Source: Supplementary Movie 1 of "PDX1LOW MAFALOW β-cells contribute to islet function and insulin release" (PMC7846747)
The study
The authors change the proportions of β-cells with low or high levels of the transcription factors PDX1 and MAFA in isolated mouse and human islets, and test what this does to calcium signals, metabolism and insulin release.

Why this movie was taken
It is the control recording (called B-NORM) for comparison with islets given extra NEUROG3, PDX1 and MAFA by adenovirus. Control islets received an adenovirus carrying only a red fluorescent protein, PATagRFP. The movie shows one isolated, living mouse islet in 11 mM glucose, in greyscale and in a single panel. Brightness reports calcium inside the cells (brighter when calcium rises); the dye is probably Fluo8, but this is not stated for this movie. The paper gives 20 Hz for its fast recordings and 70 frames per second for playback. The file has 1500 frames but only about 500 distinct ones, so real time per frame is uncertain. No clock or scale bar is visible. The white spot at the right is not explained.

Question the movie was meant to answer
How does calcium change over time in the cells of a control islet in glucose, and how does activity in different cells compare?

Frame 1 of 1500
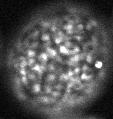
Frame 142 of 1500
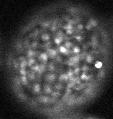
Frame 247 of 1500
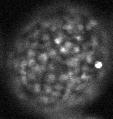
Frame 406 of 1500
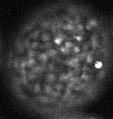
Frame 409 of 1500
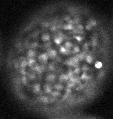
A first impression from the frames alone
The burst cycle may be speeding up during the recording. Onsets near frames 409, 746, 1086 and 1392 give spacings of 112, 113 and 102 distinct images. Cells are already bright at frame 1, so the opening pulse began before the file. Its onset is then at least about 136 distinct images before the frame 409 onset, assuming three file frames per distinct image. The spacings are thus at least 136, then 112, 113 and 102, and the third pulse is also the narrowest (about 52 against 65 and 70). The islet may be adapting: slow potassium currents, ER filling, metabolism, temperature or light exposure could shorten the cycle. A 'steady' control baseline may therefore be drifting, which matters when comparing it with treated islets.

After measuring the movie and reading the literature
Islet calcium bursts arrive sooner, mostly through shorter pauses
In this one control islet the calcium bursts come closer together, mainly because the four quiet gaps between bursts shrink from about 95 to 57 images, but four cycles cannot tell a lasting speed-up from ordinary wandering of the rhythm.

Beta-cells in an islet fire together: calcium jumps, stays high, then falls and rests. What this movie cannot settle comes first: with one islet, four cycles and no time stamps, a lasting acceleration cannot be tested, and no cause can be.

The observation itself is correct. Onsets at file frames 409, 746, 1086 and 1393 give intervals of 112.3, 113.4 and 102.1 images. The third is shortest in 39 of 39 filtered spots and in 46 of 50 without the filter. The cells are coupled, so this is one islet measured precisely.

The cut-off first cycle is more useful than the reader thought, because its whole pause is visible. The four pauses last about 95, 66, 65 and 57 images; bursts last about 46, 49 and 45. The first pause exceeds the fourth in 50 of 50 spots, but all four fall in strict order in only 34. The shortening is therefore mainly in the pause. The reported narrowing of the third pulse mostly disappears at a higher threshold.

Lost images are an unlikely reason. Falls aligned on burst end nearly overlap, so later pauses look cut short, not compressed, although the fourth runs slightly lower. Noise is constant and the image moves at most 0.15 pixel.

Is the islet speeding up? Movie 5, the only other movie with regular bursts, gives evidence on both sides. It has no trend, and runs of four falling pauses still occur there (1-2 of 9 windows), so order alone proves little. But its pauses vary only 1.24-1.29 fold, against 1.67 here, and it never shows a 9.5% interval drop (0 of 10). Movie 1 is thus less steady than Movie 5. Two control traces in the paper go opposite ways: Fig. 4d from about 32 to 20 s, Fig. 3k from about 7 to 33 s, both read by eye. I found no comment on either in the text. Supplementary Fig. 5 shows no periods.

Slice recordings report intervals varying in step across cells without an overall trend over 500 s. Islets reset by glucose removal can drift in period at 11 mM glucose, and a vehicle control showed a small fall in silent phase, put down to an outlier. I favour ordinary non-stationary bursting (about 60%) over directed adaptation (about 28%), with light or heat less likely. The practical caution holds for this clip: it is not a steady baseline for period.

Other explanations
(1) Directed adaptation in this islet (K+ currents, ER filling, metabolism, settling after the glucose step), ~28%. For: size of the silent-phase fall, rising trough, and Fig. 4d B-NORM, where both silent (7.9 to 4.4 s) and active phases (about 24 to 16 s) shorten, by eye. Against: Fig. 3k B-NORM slows, about 7 to 33 s; uneven steps; Movie 5 has no trend. The mechanisms are untested and cannot be separated.
(2) Light, heat or other imaging effect, ~8%. Against: Movie 5 loses signal yet keeps its rhythm, but it is another islet with unknown exposure. I found no imaging temperature in the passages read. Not excluded.
(3) Dropped or uneven images, ~3%. Against: decays aligned on burst end nearly overlap (lag 30: 74.0, 73.0, 73.1, 71.9; lag 40: 71.1, 69.3, 69.9, 69.2), active phase constant, camera noise 4.43-4.52 in every cycle. For, or unresolved: the fourth decay runs 1-3 grey levels lower, exponential time constants were too uncertain to compare, no time stamps, and a cut within the flat late trough would escape; no jump is seen there.
(4) Drift, focus, bleaching, ~1%: shift at most 0.15 pixel, background changes about 1 grey level; cannot move a sharp onset by 10 images.

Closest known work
Nearest: PMC3554663 (opened): mouse slice, 12 mM glucose; intervals change from one oscillation to the next alike in all cells; no trend over 500 s in 12 islets. Same: shared interval variation. Differs: shorter oscillations, no drift.
PMC11820133 (opened): isolated islets, active and silent phases measured; vehicle control had stable duty cycle but a small fall in silent phase, put down to an outlier. Same direction; differs in period and design.
PMC2793028 (opened): after glucose removal and return to 11 mM, islets run faster, one example starting <30 s then lengthening to 111 s. Same: period drift at constant glucose. Differs: opposite sign, after a reset.
PMC8021717 (opened): plateau oscillations 'rather regular', durations highly variable.
Left as new: only one more example, with the shortening confined to the silent phase in this islet.

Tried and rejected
Narrowing of the third pulse (threshold effect). Frame loss, by aligned decays and noise per cycle. Image drift. Regional disagreement of onsets (none). Same silent-phase measure in Movie 5: no trend. Identity with the Fig. 4d islet: shape and phase shares differ. Exponential fits: too uncertain. Literature searches: no exact report of acceleration at constant glucose among the hits.

